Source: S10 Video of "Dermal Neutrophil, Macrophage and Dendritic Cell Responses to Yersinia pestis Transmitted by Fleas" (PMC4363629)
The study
The authors let uninfected fleas, or fleas blocked by Y. pestis, feed on the ears of anaesthetised mice, then image the living ear skin by confocal microscopy to follow how innate immune cells respond at the bite sites.

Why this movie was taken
It is the no-flea control for the dendritic cell experiments. An empty feeding chamber was placed on the ear of a naïve CD11c-YFP mouse (10 min according to the related figure), and imaging began about 15 min later. YFP+ cells (yellow) are called dendritic cells in the paper, though the reporter also marks other mononuclear phagocytes and not every dendritic cell subset. Sytox Blue, a DNA stain that enters damaged cells, was injected beforehand; blue is shown only in the first few seconds. Single panel, 20x objective, Z stacks every 2 min, stated to last 4 h; the clock in the last frame reads about 4 h 42 min. No scale bar is visible in the supplied frames.

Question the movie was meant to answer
What do YFP+ cells in the ear dermis do over several hours without flea exposure, and does their movement have any preferred direction?

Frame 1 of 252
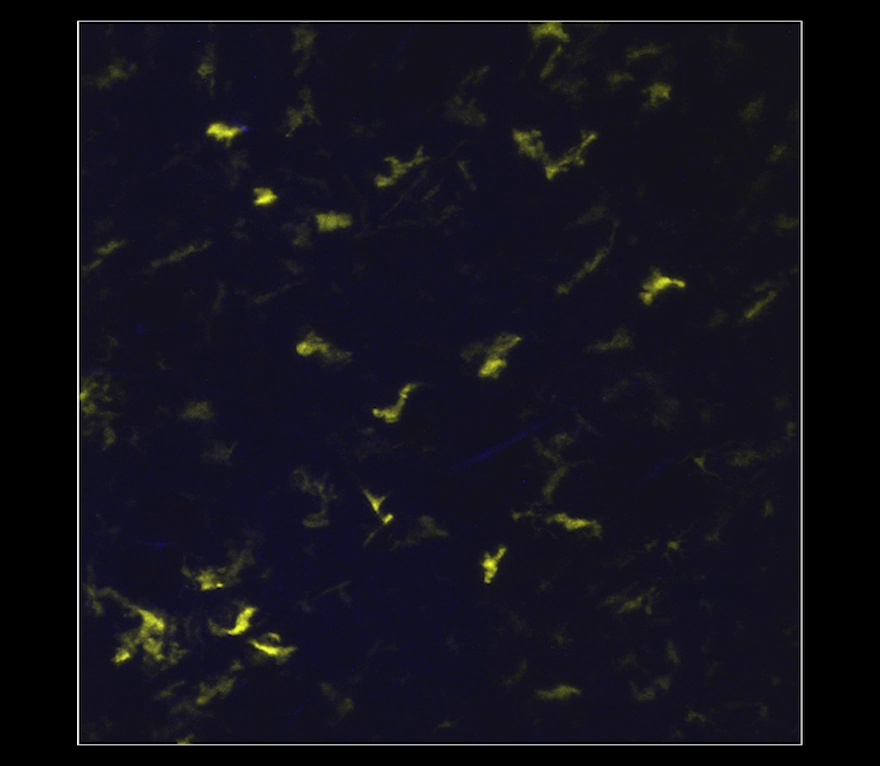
The ear dermis of a naïve mouse holds a resident network of mononuclear phagocytes, seen here through YFP driven by the CD11c promoter. Most are probably dermal dendritic cells. Epidermal Langerhans cells carry this reporter too (PMC2583051), so some of the small, many-armed cells could be those if the stack reaches the epidermis, and other mononuclear phagocytes may also express it. In resting ear skin imaged elsewhere, dermal dendritic cells crawl through the collagen-rich matrix while Langerhans cells stay in place, and danger signals slow the dermal cells (PMC2583051). This control asks what they do when the ear has been handled and chambered but not bitten, giving the baseline for judging any recruitment by fleas or Y. pestis.

At the start, the YFP+ cells are spread through the tissue as individuals and small loose groups, with no single focus of accumulation. Their shapes are mixed: some are compact, others branched or curved, and several are drawn out along a shared diagonal, perhaps guided by collagen or vessels. Dim, blurred cells probably lie deeper or express less reporter. The Sytox signal is almost all thin lines, more likely fibres or hairs than nuclei; even the bright spot beside one YFP+ cell is the end of a short line. Widespread cell damage is therefore not evident. Polarised shapes suggest motility, but one frame cannot show movement or its direction.

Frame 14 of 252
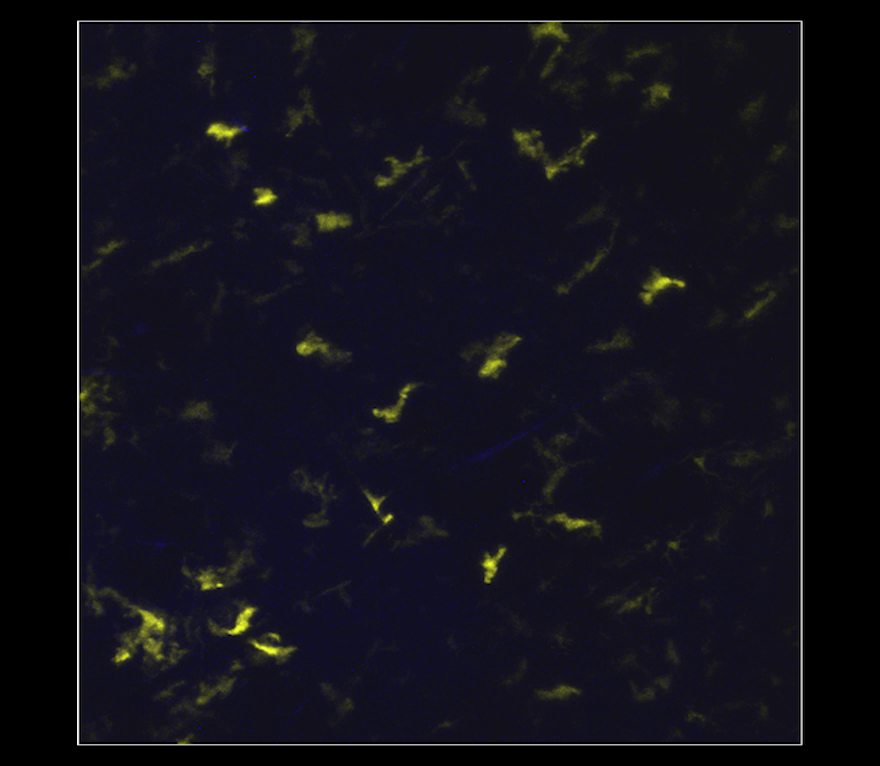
The YFP+ cells show no detectable change: every bright cell keeps its position, and even thin processes and the faint outlines of deeper cells keep the same form. Living dermal phagocytes usually reshape their processes within minutes, and a tissue-wide standstill this exact is unlikely. The movie is therefore probably holding its first time point while the Sytox signal is displayed, so this stretch should not be read as evidence that the cells are sessile, or as a measure of their speed or direction.

It does confirm the starting state. Sytox still shows little beyond thin lines and the short bright streak touching one YFP+ cell. That streak looks more like a hair or fibre than a nucleus, although a damaged cell beside the phagocyte cannot be excluded. There is no cluster of Sytox-labelled nuclei of the kind seen in the study's flea-bitten ears, so chamber placement has left no obvious injury focus here that might draw YFP+ cells in.

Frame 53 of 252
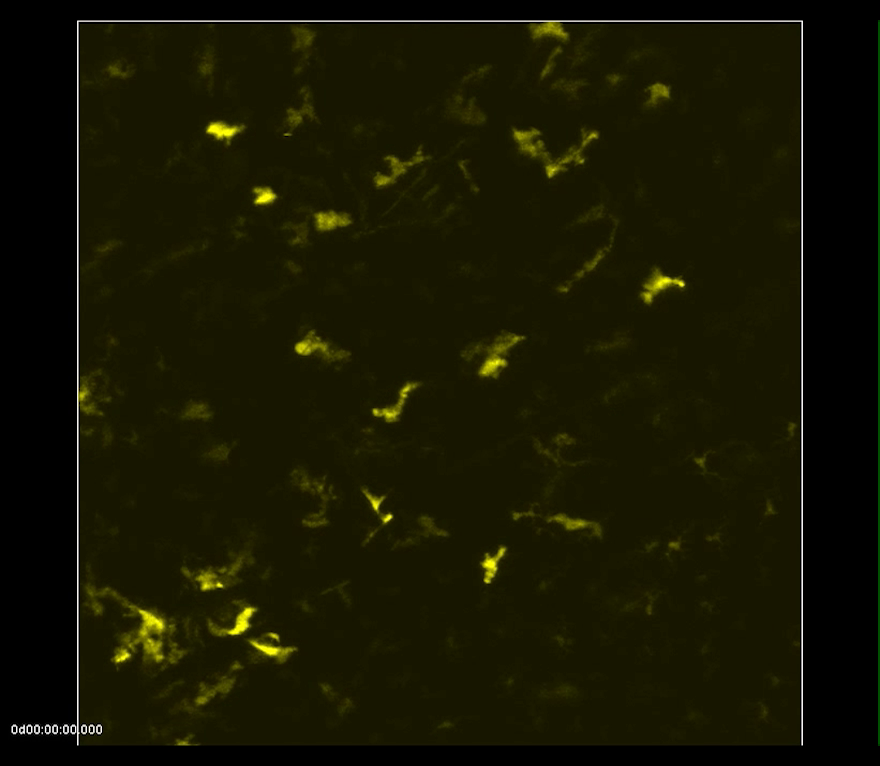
The YFP+ cells have not yet moved: the clock reads zero, and the bright cells keep the same positions and fine processes, down to the branched cell at mid-tissue and the curved pair near the densest loose group. This confirms that the opening was a held first time point, so the stillness says nothing about how motile these cells are.

Several dim or elongated YFP+ cells seen before are now faint or missing, mostly toward one side of the field, while dim cells around the densest group have become clearer. With no time elapsed they cannot have left or switched the reporter off or on; a change in displayed depth or contrast probably explains it, and later disappearances of faint cells need the same caution. Sytox is no longer displayed, so cell damage cannot be followed from here. The scattered, unfocused network is the starting point from which any migration should be judged.

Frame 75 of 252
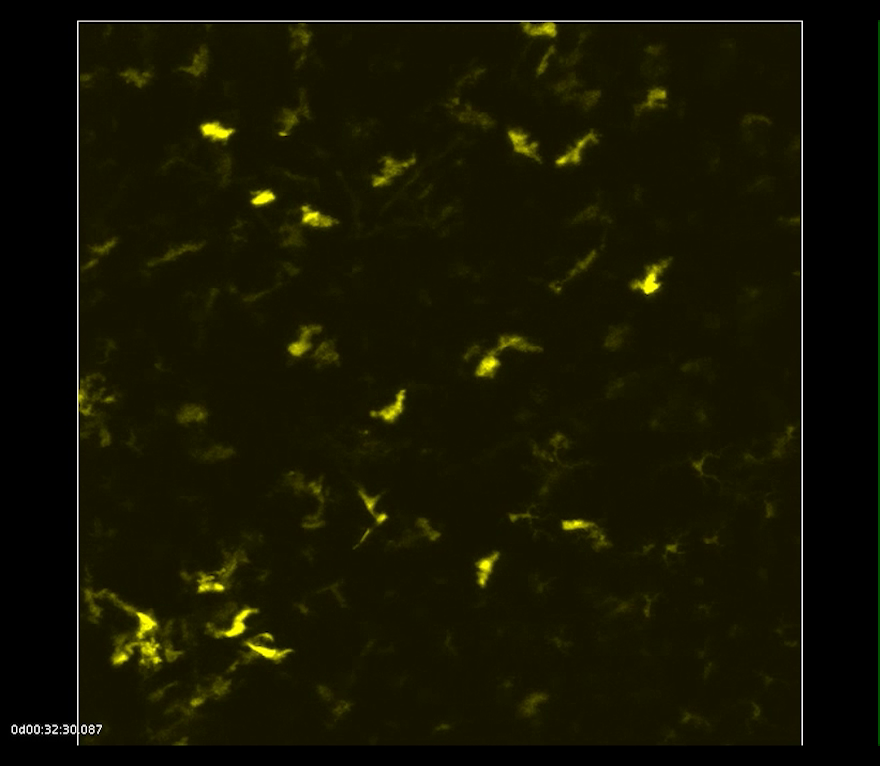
The YFP+ cells are now visibly alive and active, but over these 32 minutes they mostly probe in place rather than migrate. A pair that met tip to tip draws apart as the linking process thins and retracts after about 15 minutes, leaving two shorter cell bodies with a clear gap. Near the centre of the tissue, one cell's compact body stays put while a dimmer strand over its upper side swings outward and lengthens; this could be its own arm or a second cell overlapping it. Nearby, an S-shaped cell shortens, and a bright branched cell rounds up and then sends out a new process. Such remodelling probably reflects actin-driven sampling of the matrix, as described for dermal dendritic cells elsewhere.

Net displacement is small, and much of it is a slight shift shared across the field, which suggests tissue drift rather than directed crawling. The curved pair hardly changes shape, so activity varies between cells. No focus of accumulation forms. Some faint elongated cells become clearer, but a change in depth could explain that as readily as arrival.

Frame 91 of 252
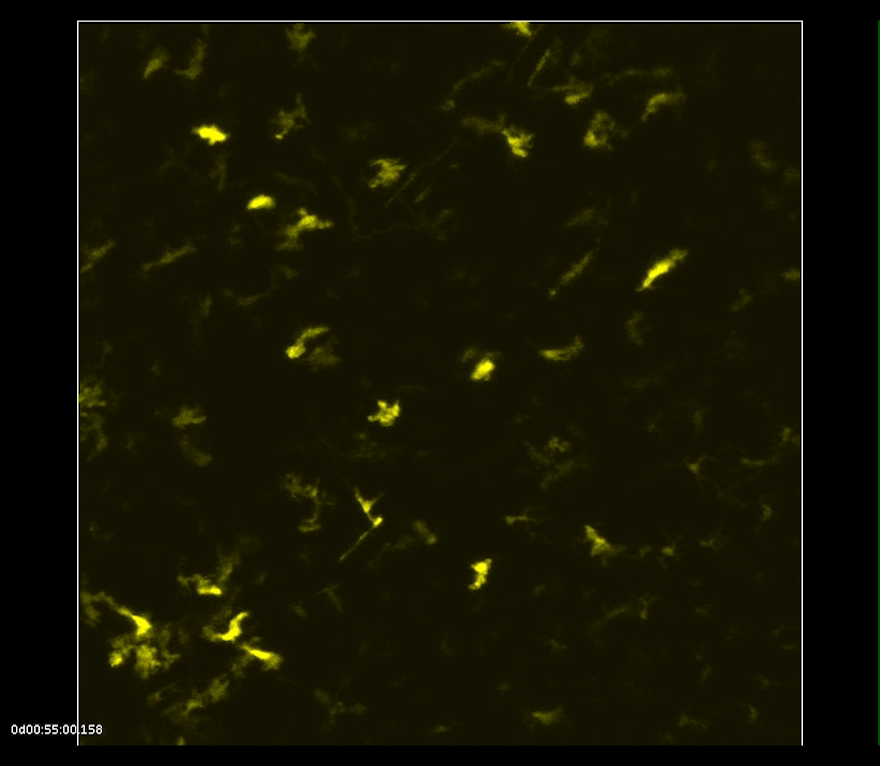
A few YFP+ cells now crawl while most keep probing in place, so the resident network is a mix of motile and anchored phagocytes. In the clearest case, the dim strand overlying the compact central cell proves to be a second cell: it thins, slides off from about 42 minutes and is clearly separate by 45, then crawls away with a bright rear end of its own, though a shed fragment cannot be fully excluded. Another cell lower in the tissue shifts its bright body along a dimmer process, consistent with a leading protrusion followed by the rear. One of two neighbouring upper cells moves off and spreads into a broad, lobed shape, while its partner stays near its starting place.

Elsewhere the cells remodel on the spot. A branched cell elongates along the shared diagonal by about 42 minutes, perhaps following matrix fibres; a tapered one becomes lobed; and the Y-shaped cell extends a thin process. The three movers head broadly toward the same side on diverging paths, too few to show a bias, and no cluster forms.

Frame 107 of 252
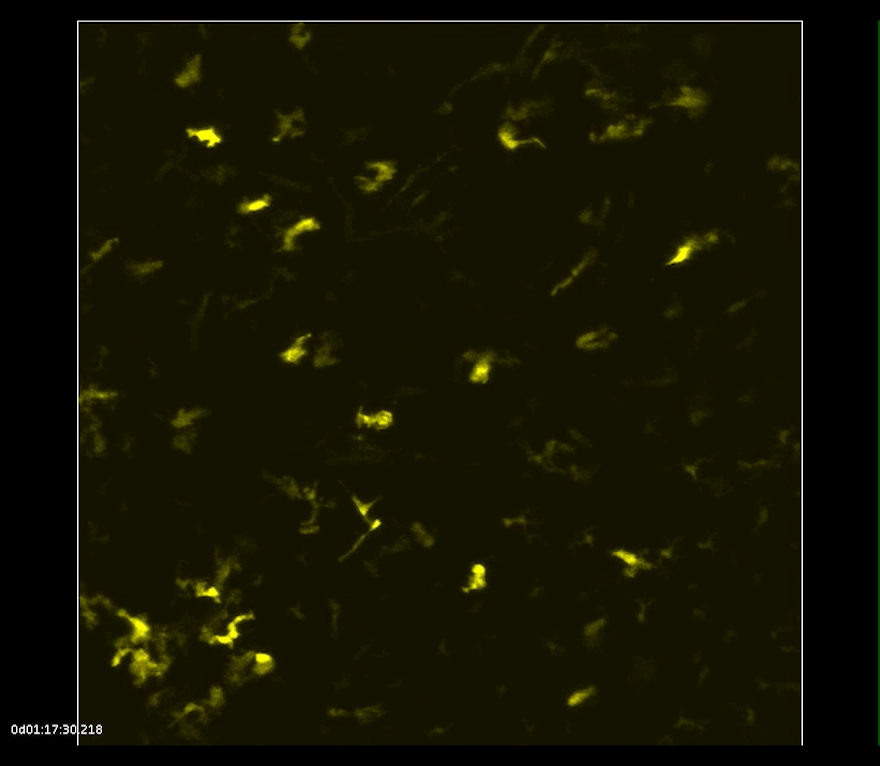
The motile minority of YFP+ cells keeps crawling, and one cell shows how it steers. In the lower tissue, a cell elongated across its later path puts out a side process by about 65 minutes and is briefly L-shaped; the older arm then withdraws and the body follows the new branch. This resembles the branch selection used by amoeboid cells elsewhere, probably with actin extending the winning arm and myosin retracting the other. The cell that left its compact central neighbour moves farther away. The bright cell aligned with the shared diagonal advances along its own axis, as expected if fibres guide it.

Most displacements are about a cell length or less in 22 minutes, exceeding the small field drift. Of roughly ten cells that move appreciably, about three-quarters or more now head toward the same side, so a temporary shared bias is possible. An elongated cell on the opposite side shifts the other way, which weakens the case for a cue acting on the whole tissue.

Other cells remodel in place: one near the centre changes from star-shaped to a dumbbell, and one in the densest group rounds up. The Y-shaped cell barely changes.

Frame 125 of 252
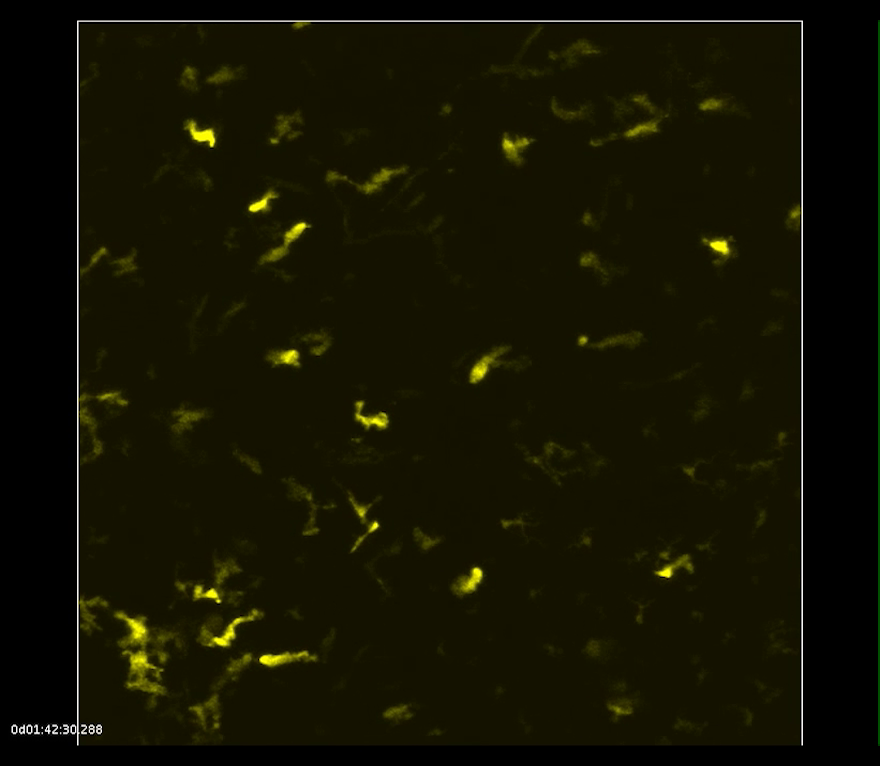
The motile YFP+ cells advance by a stretch-and-retract cycle, shown best by a bright cell in the lower tissue. It elongates with a long tapered rear until about 87 minutes, pulls that tail in by 95, then sends a new process off its previous line by 102. Front-led actin protrusion and myosin-driven rear contraction probably power this, and the turn suggests that direction is renegotiated each cycle. The cell aligned with the shared diagonal likewise moves into the space held by its leading end, drags in its rear and becomes compact.

The movers now share a direction more than chance would readily give: of about 15 cells that shift by more than a third of a cell length, some twelve go toward the same side, while thin branched cells, including the Y-shaped one, stay put, so tissue drift cannot explain it. The few that go the other way lie mostly on the opposite side of the field. A weak local cue, aligned matrix or simple coincidence could produce this; nothing in the movie tells which.

Other cells reshape with little travel: a folded cell right of centre straightens into a rod and condenses one end into a small round bright spot, a rounded cell in the densest group extends a long arm, and a hooked upper cell withdraws its process. No new focus forms.

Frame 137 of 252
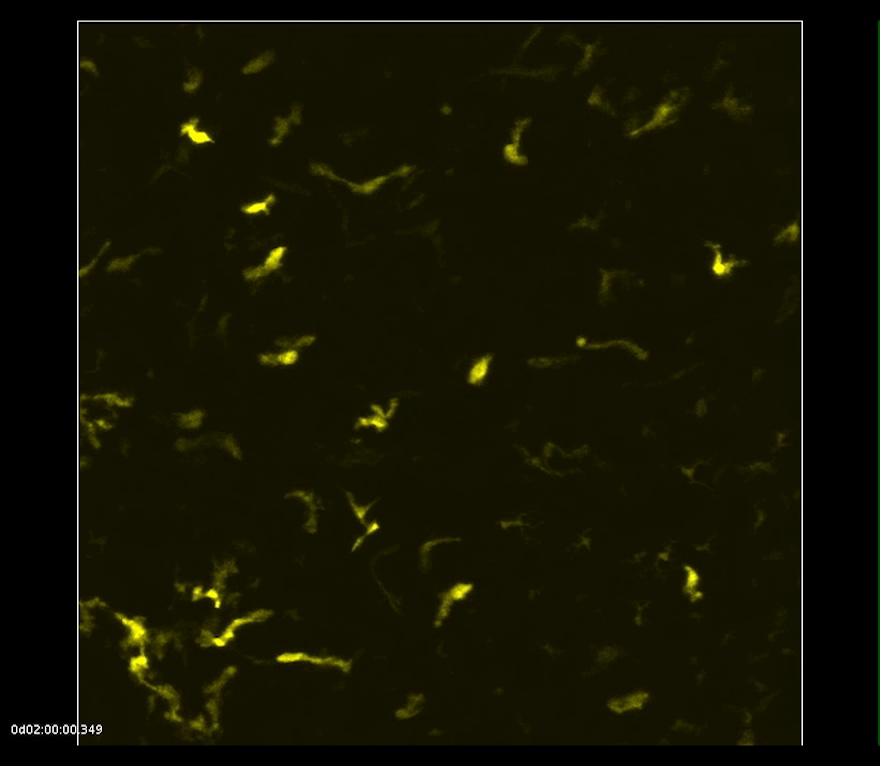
The YFP+ cells keep sampling and crawling, and their shared direction begins to loosen: about two-thirds of the movers still head toward one side, but others turn across it or oppose it. The bright rod in the lower tissue stretches forward while its rear also advances. A cell on the far side pivots: its bright body moves into its former side arm by about 110 minutes, then the cell turns lengthwise across its old axis. An upper cell on that side bends into a crescent and shifts its body downward, leaving processes behind, while a diagonal cell on the opposite side slides along its own axis the other way. This fits locally guided wandering better than one attractant acting on all cells, though a weak bias may persist.

A compact central cell loses its dim arm between about 107 and 112 minutes, leaving a separate elongated form. That is probably an overlapping cell moving clear, though shedding cannot be excluded.

Others extend on the spot: a branched upper cell opens into a wide V, and cells in the densest group draw out into thin strands. The Y-shaped cell and small star-shaped cells stay anchored, and no new focus forms.

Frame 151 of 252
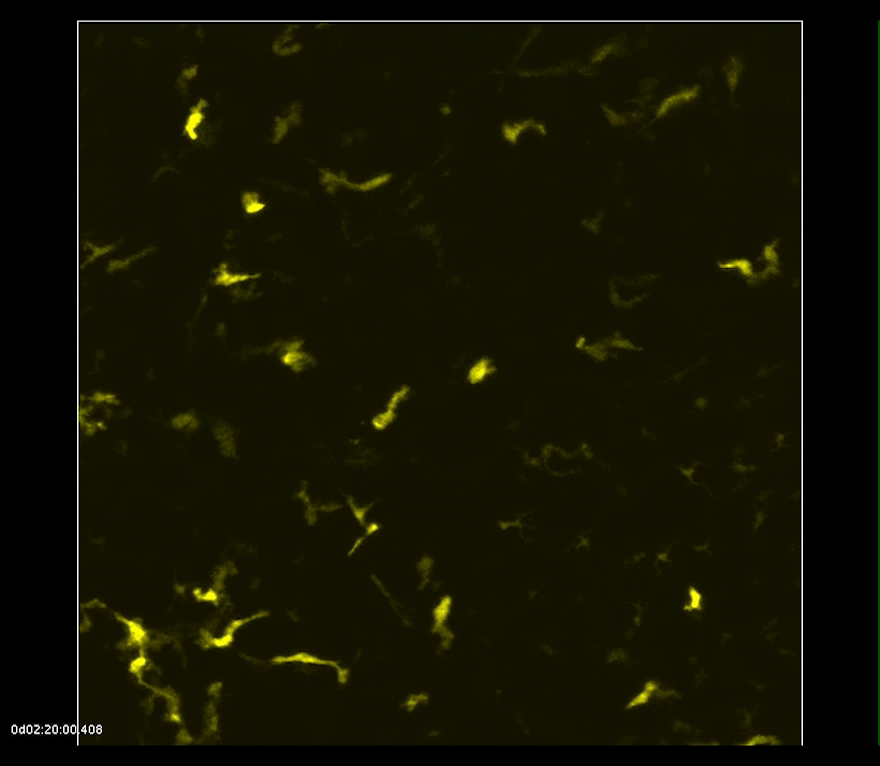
Individual YFP+ cells redirect their polarity independently, and the earlier lean toward one side is gone: of about 18 cells that move appreciably, roughly half go each way. In one upper cell, the bright body travels more than a cell length into its formerly dim end, mostly after about 125 minutes, while the old bright end narrows to a trailing process by 140. The cell just below it meanwhile keeps its body in place and only reworks its arms. This supports locally set polarity, probably a shifting balance of actin protrusion and rear contraction, over a shared gradient.

The branched central cell folds its two arms into one, becoming a dumbbell along the shared diagonal by about 132 minutes. The wide-V cell withdraws one arm and broadens at the opposite end.

On the far side, a bright cell stretches toward a dimmer neighbour that approaches from the field's edge; a faint bridge joins them at about 132 minutes, they part by 137, and they meet again at 140. Attraction is possible, but chance or overlap in depth is as likely. The rod stalls and bends its tip, the Y-shaped cell stays anchored, and no cluster forms.

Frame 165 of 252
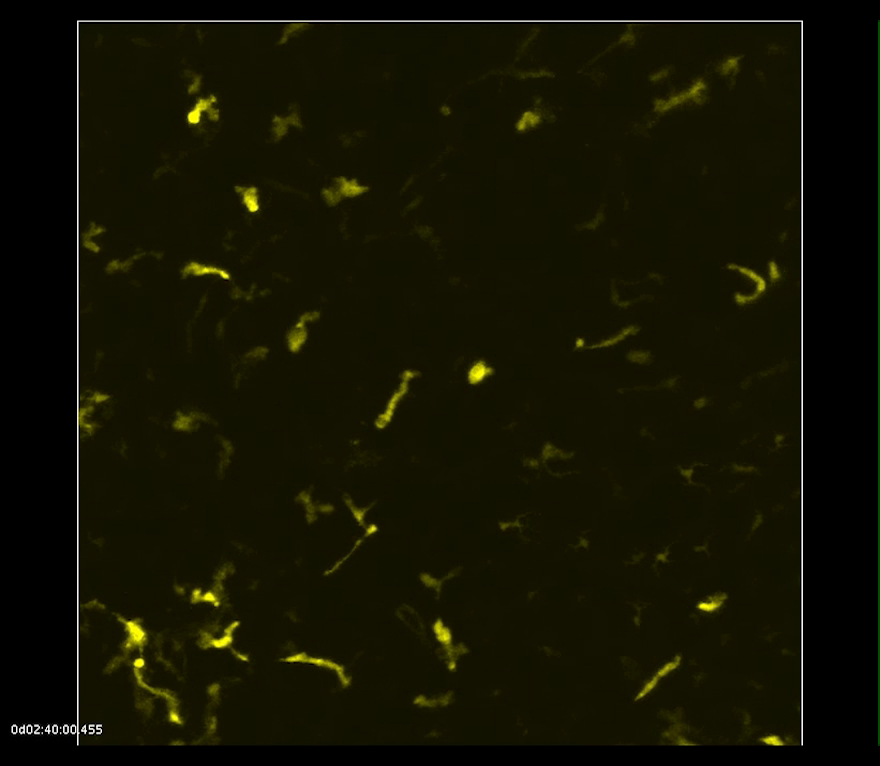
The YFP+ cells switch between reaching out and contracting, each on its own schedule, so leading ends rarely last. A branched upper cell withdraws its thin process on one side, pushes another out the opposite way from about 145 minutes, and shifts its body after it, ending as a rod. The former wide-V cell narrows to a dumbbell by about 148 minutes, then collapses to a lobed form within the next ten, probably through actomyosin contraction. Below, another cell sends up a new branch at 150 minutes and moves into it; its dim side arm is left separate, either an overlapping cell or a detached fragment.

Anchored does not mean inactive: the Y-shaped cell roughly doubles one process while its body stays put, and the central dumbbell lengthens from a nearly fixed end.

On the far side, the approaching neighbours appear to touch, then the bright cell curls into a hook with a gap beside it, giving no sign of lasting attraction. Directions remain mixed and no cluster forms.

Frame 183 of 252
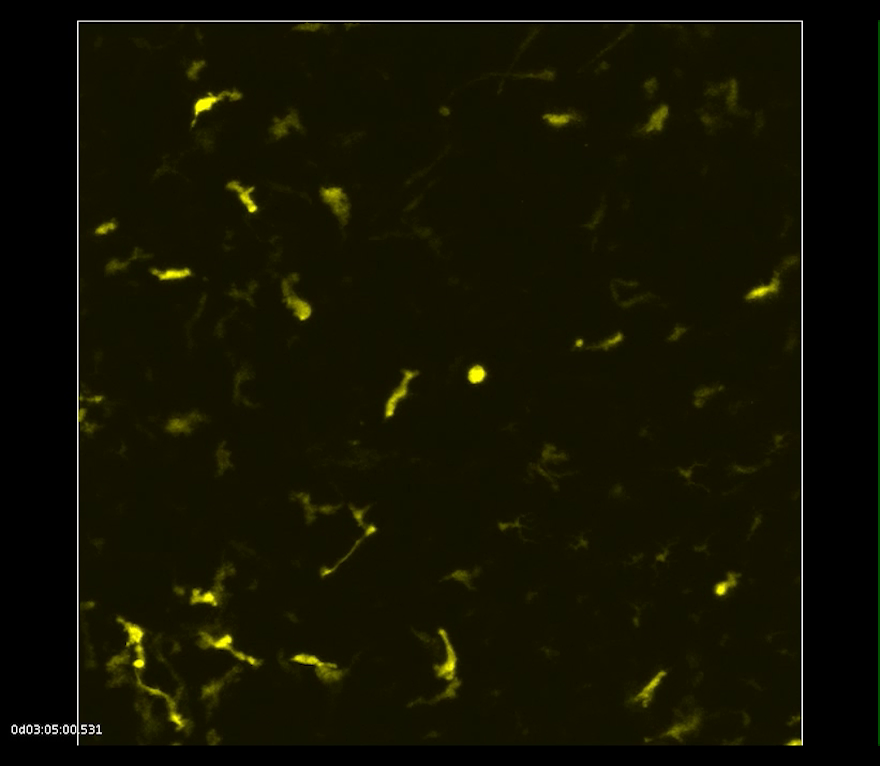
The YFP+ cells keep cycling between extension and contraction, and one goes further than before: the compact central cell, already shortening slowly, loses its last stubby process between about 165 and 180 minutes and is a smooth sphere, holding its place, by 185. Its outline area hardly changes as it rounds and its YFP does not fade. Uniform cortical contraction, with polarity lost, would explain this, but preparation for division or early death are alternatives, and Sytox is not displayed to test the latter.

On one side, a bright rod shows the stretch-and-retract cycle again: it elongates outward by about 178 minutes, then draws in its rear, gaining roughly a cell length. Two cells along the upper edge of the field shift toward each other, and the rod heads away from both, so directions remain mixed. One of the two leaves a dim piece behind, either an overlapping cell or a detached process.

The hooked cell on the far side pulls in its curved arm by about 178 minutes and again nears its neighbour. The central dumbbell shortens from one end, while the Y-shaped cell stays anchored. No cluster forms.

